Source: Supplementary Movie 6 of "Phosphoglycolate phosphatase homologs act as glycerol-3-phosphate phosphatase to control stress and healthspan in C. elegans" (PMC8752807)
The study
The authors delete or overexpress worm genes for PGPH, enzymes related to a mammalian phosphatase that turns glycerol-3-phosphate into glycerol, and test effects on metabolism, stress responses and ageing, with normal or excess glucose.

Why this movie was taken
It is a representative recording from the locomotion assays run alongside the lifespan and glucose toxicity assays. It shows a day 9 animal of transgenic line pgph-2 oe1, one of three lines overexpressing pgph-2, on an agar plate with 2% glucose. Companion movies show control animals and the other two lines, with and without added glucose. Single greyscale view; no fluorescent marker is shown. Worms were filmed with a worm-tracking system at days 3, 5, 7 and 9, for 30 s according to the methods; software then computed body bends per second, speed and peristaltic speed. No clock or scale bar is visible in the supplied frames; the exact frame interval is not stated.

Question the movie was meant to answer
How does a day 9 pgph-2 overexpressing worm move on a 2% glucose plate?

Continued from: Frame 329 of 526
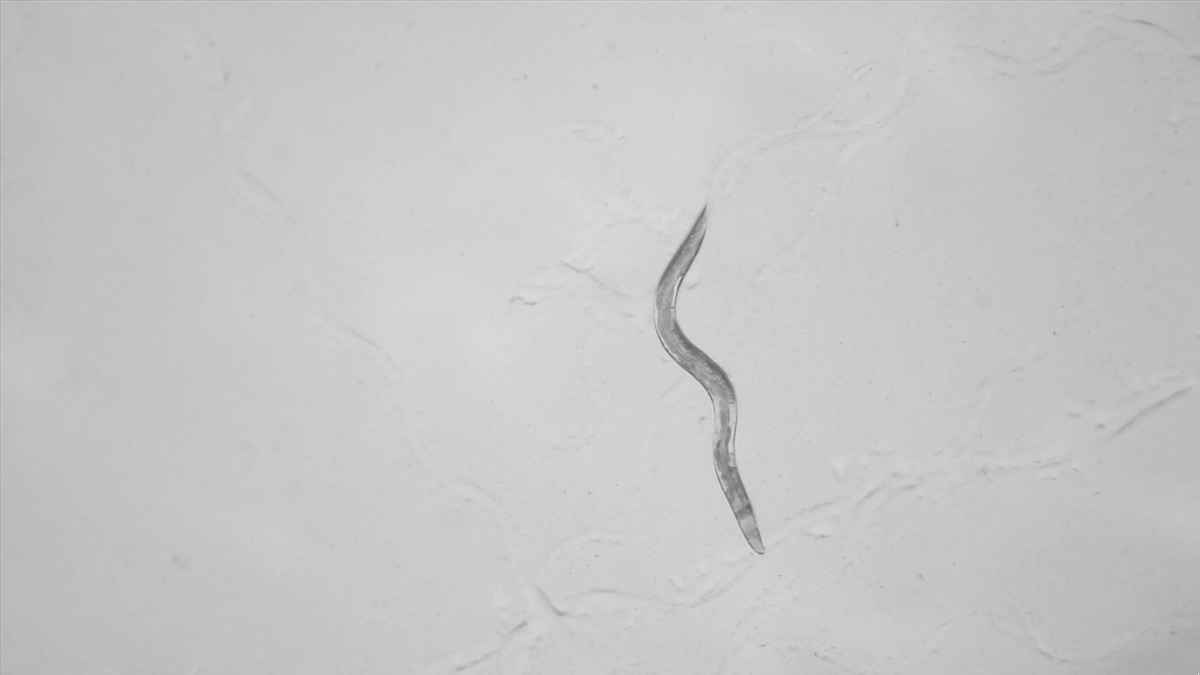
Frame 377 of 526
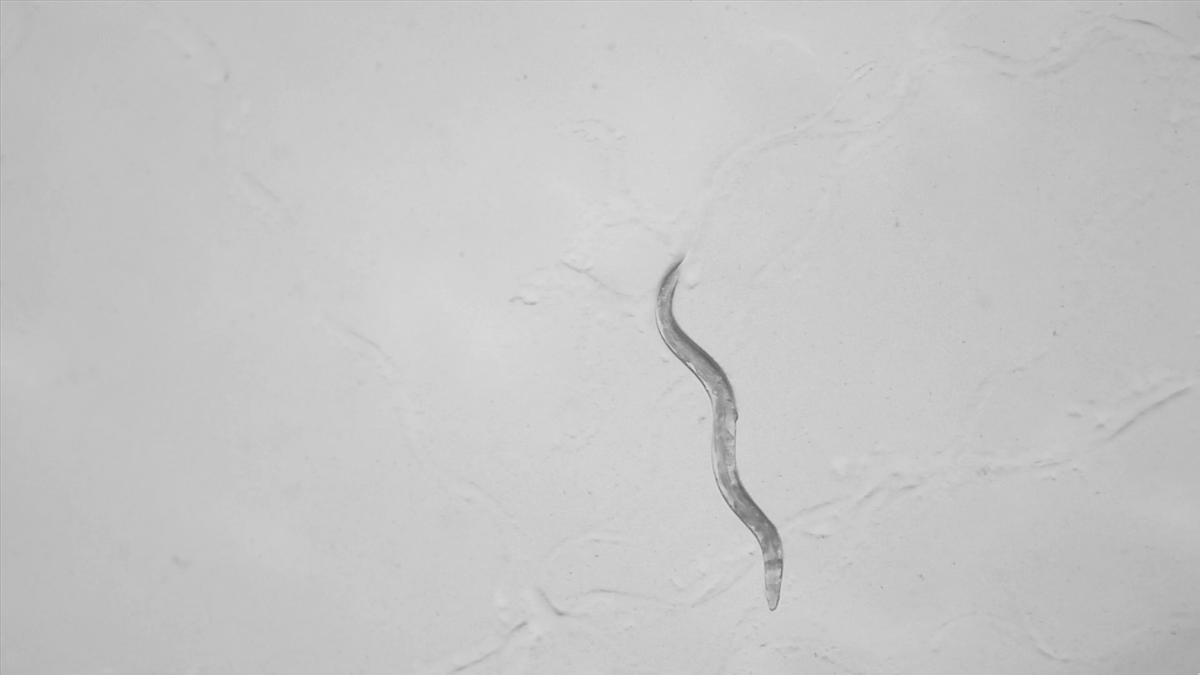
The worm keeps crawling forward and starts another dorsal half-cycle, which this time spreads beyond the head. By frame 337 the nose has swung back ventrally, supporting the view that the preceding dorsal flicks were exploratory. It turns dorsally from about 345–353, hooks most strongly near 369, then relaxes by 377 while the dorsal bend stays behind it at the pharynx–intestine junction. Head motor neurons probably started this bend, and dorsal B-type neurons are probably beginning to relay it.

Tissue still slides through the older bends: the vulva has left the posterior ventral bend and now protrudes on the outer side of the mid-body dorsal bend. The body advances steadily by roughly a seventh of its length, slightly faster than before. The head crosses the old track without visibly pausing or following it.

Successive propagating dorsal turns start about 165 frames apart, perhaps 9–10 s if the clip spans 30 s. The rhythm is thus slow but organised; its cause remains unresolved without controls.

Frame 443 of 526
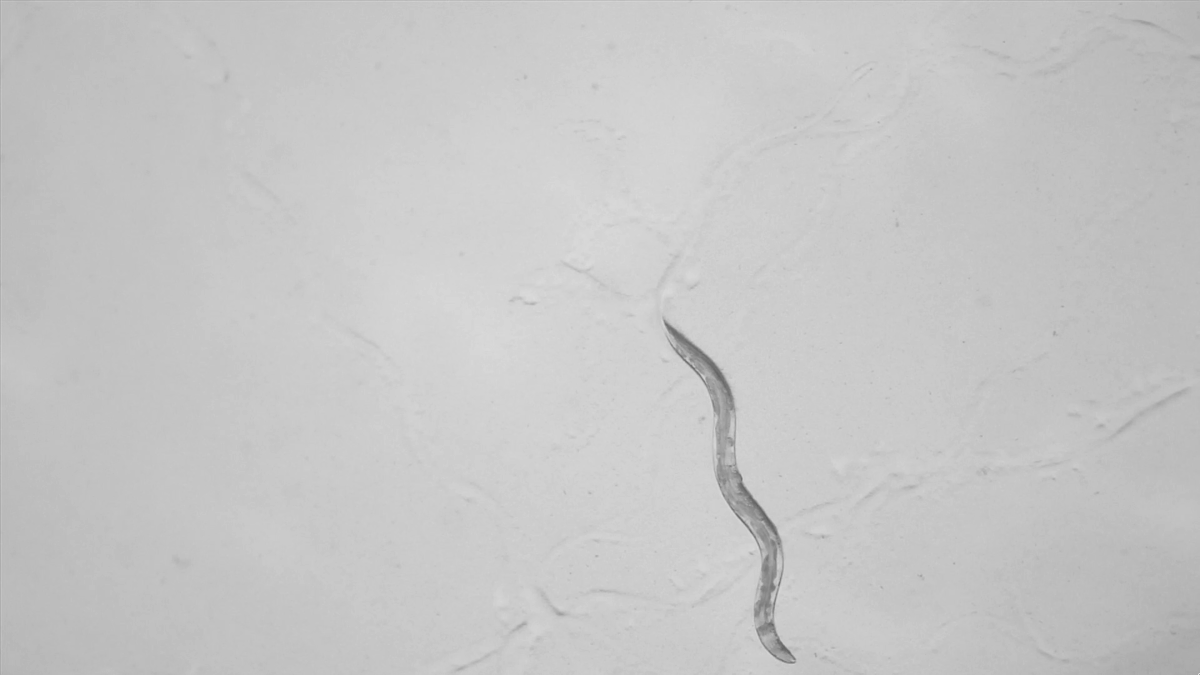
The worm completes its dorsal half-cycle at the head and enters a new ventral one while crawling forward. The nose straightens by frame 388, then hooks dorsally again to a deeper peak near 410, so the earlier relaxation was a pause within the dorsal phase. It straightens by 415, has crossed to the ventral side by 421, eases briefly around 432–437, and bends more deeply ventrally by 443, with the pharynx–intestine junction now near the new ventral bend. The dorsal bend stays behind on the agar and now lies in the anterior intestine region, supporting relay by dorsal B-type neurons.

The vulva moves from the outer side of the mid-body dorsal bend to the inner side of the ventral bend. Ventral muscle there has therefore gone from stretched to shortened, as alternating excitation and inhibition should produce.

The body advances about a sixth of its length, slightly slower per frame than last time and slowest around frames 388–412, while the nose makes its dorsal hook. This ventral turn comes roughly 145 frames after the previous propagating one, a little shorter than the 165-frame dorsal interval: a slow but fairly regular rhythm.

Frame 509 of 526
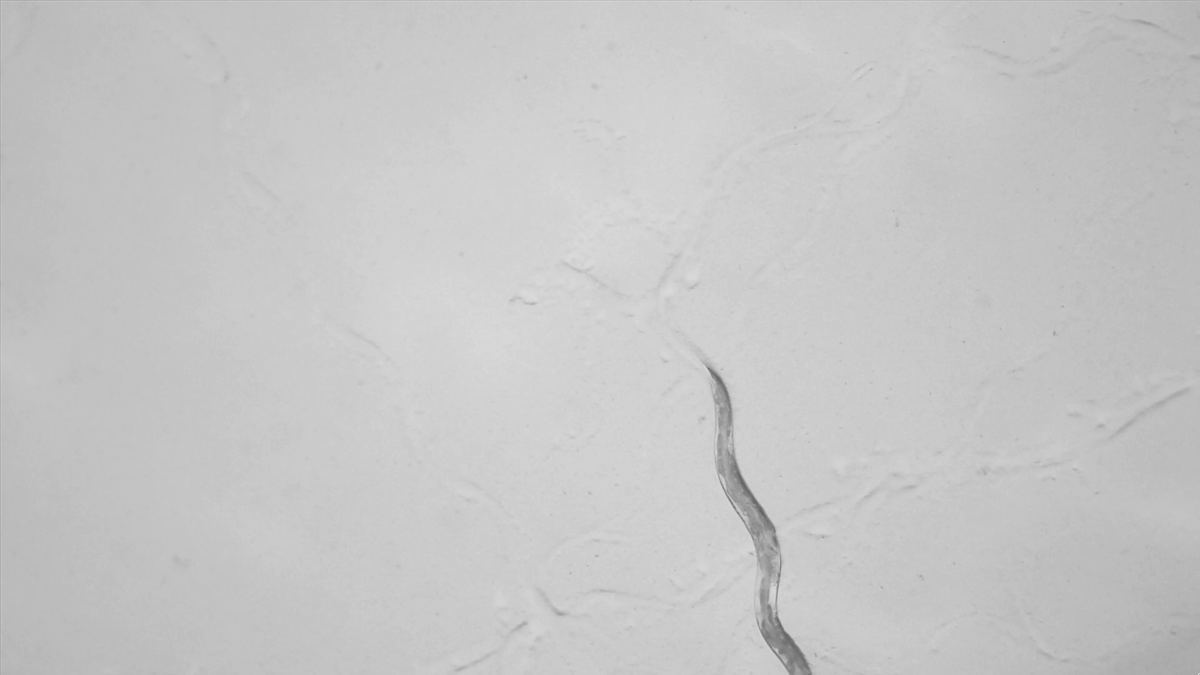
The worm keeps crawling forward, and its mid-body returns to the dorsal half of the cycle. The dorsal bend last seen in the anterior intestine region stays put on the agar until the vulva slides into it, so the vulva passes from the inner side of a ventral bend to the outer side of a dorsal one. Ventral muscle there has lengthened again. The next ventral bend also holds its place as more anterior intestine moves through, so B-type motor neurons are probably still relaying the wave. The vulva passed the peak of the previous dorsal bend around frame 351 and has not quite reached this one's, so a full cycle takes more than about 155 frames, perhaps 9 s or more if the clip spans 30 s.

The tail advances about a sixth of a body length along its groove, but roughly two-thirds of that comes before frame 476. Forward drive has probably weakened without a visible reversal. The head leaves the field from about frame 454–465, so whether this slowing accompanies a head turn cannot be judged.

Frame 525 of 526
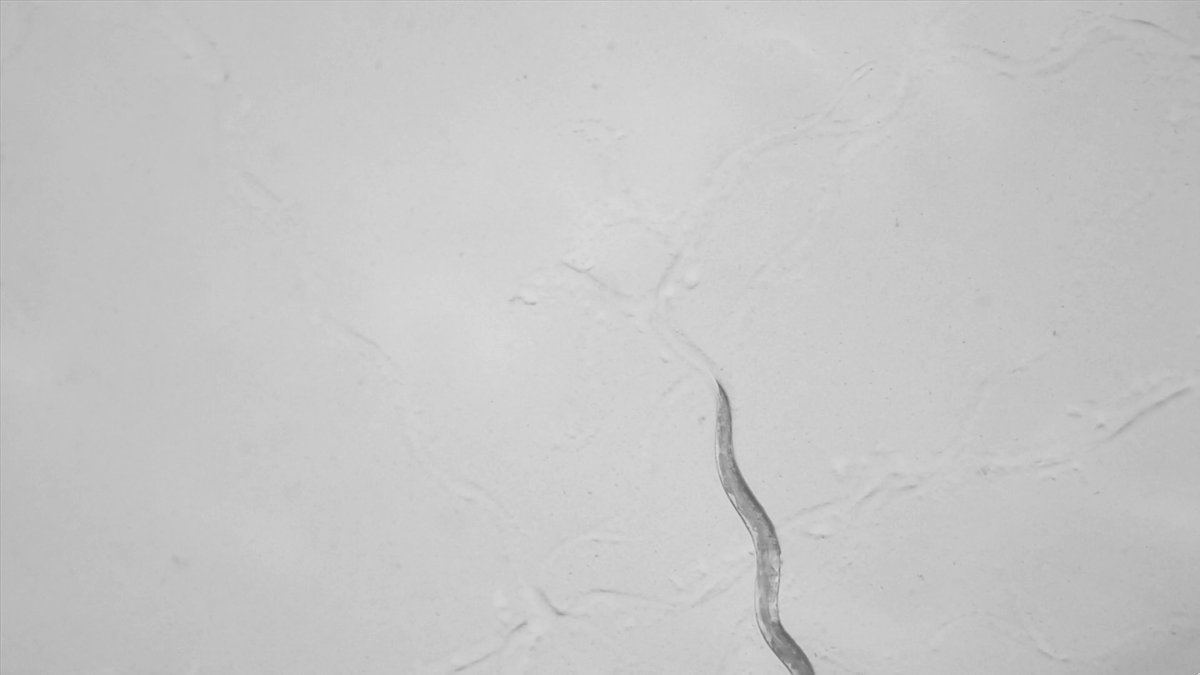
The worm ends the clip crawling forward, with its tail sliding steadily along the groove for about a twentieth of a body length. That is close to its usual pace per frame, so the slowing after frame 476 looks like a transient dip in drive. The vulva moves closer to the peak of the dorsal bend, which holds its place on the agar. Ventral muscle there is probably near its longest as dorsal B-type neurons hold the opposite side contracted. The head remains out of view, so its final bend is unknown.

Across the movie, this day 9 *pgph-2* overexpressor on 2% glucose crawls slowly, with one brief reversal and some hesitant phases, but keeps regular bends that travel cleanly along its body. Muscle, motor circuit and energy supply therefore still support locomotion. Whether extra phosphatase preserved this, for instance by diverting glucose carbon to glycerol, depends on matched controls and measurements across many animals.

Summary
*C. elegans* crawls by alternating dorsal and ventral contraction of body-wall muscle. In the known circuit, B-type motor neurons drive forward bends and A-type neurons drive reversals, with proprioception relaying each bend along the body. This worm advanced about a twentieth of a body length by frame 31, its head swinging without sending a bend back. From about frame 35 to 95 it reversed by about three-tenths of a body length, its tail leading and its head drawn back through the deep dorsal bend. As the reversal ended, the head swung ventrally, and that bend stayed fixed on the agar to become the first bend of the forward run. The worm crept forward, nearly idled at about frames 113–130, then crawled forward to the end. Each bend held its place on the agar while tissue slid through it, as the relay model predicts. The body covered about 1.1 body lengths between the end of the reversal and frame 525. Propagating bends recurred about every 145–170 frames, perhaps 8–10 s if 526 frames span 30 s. Propulsion was uneven: it almost stopped near frames 196–202 and dipped again at about 476–505, then recovered.

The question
The day 9 *pgph-2* overexpressor on 2% glucose moves slowly but with good coordination. It switches between forward and backward crawling (frames 35–137) and sustains forward crawling with fairly regular, cleanly travelling bends (frames 137–525; compare 241, 377 and 525). No paralysis, uncoordinated bending or coiling is visible. In the companion clips on glucose, the control animal swings its head but shifts its body centre by less than a tenth of a body length over the whole clip; the oe4 animal advances roughly a quarter of a body length and then backs up; and the oe6 animal crawls steadily. This worm thus travels much further than the one control shown. In later work by the authors, *pgph-2* overexpression improved locomotion on excess glucose across many animals [PMC10457390]. These single clips fit that but cannot prove it. Numbers remain limited: there is no scale bar or stated frame interval, the companion clips run from 235 to 826 frames so a 30 s length is not assured for each, and the head is out of view after about frame 465.

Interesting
1. The worm re-aimed by roughly 75 degrees without a sharp turn. A shallow ventral bend set as the reversal ended (about frames 100–109) was kept and became the first bend of the new course. Aged worms might favour such shallow reorientation. The course change is clear; its meaning is a guess. Reversal length and turn angle could be scored across ages and genotypes.

2. Nose movements separated from the body wave. Dorsal nose turns around frames 17–31, 121–127, 291–294 and 310–326 did not travel backward, whether the body was nearly idle or crawling steadily. The reversal ran at about twice the average pace of the later forward crawl. Slow forward travel may therefore reflect weak forward drive more than muscle failure. I am fairly sure of the separation and the speeds, less of the cause. Calcium imaging of AVB, B-type neurons and muscle could test it, as could optogenetic muscle stimulation.

3. Mid-body bends became shallower, from the deep dorsal bend at frame 1 and the ventral bend at 241 to gentler ones at 377 and 509. The fall is modest and uneven: the tail-half bend at frame 1 was already shallow, and the head still bent strongly at 443. It could reflect recovery from reversing, a change in surface resistance or fatigue. One animal is weak evidence; longer tracking with curvature measurements on uniform agar would help.

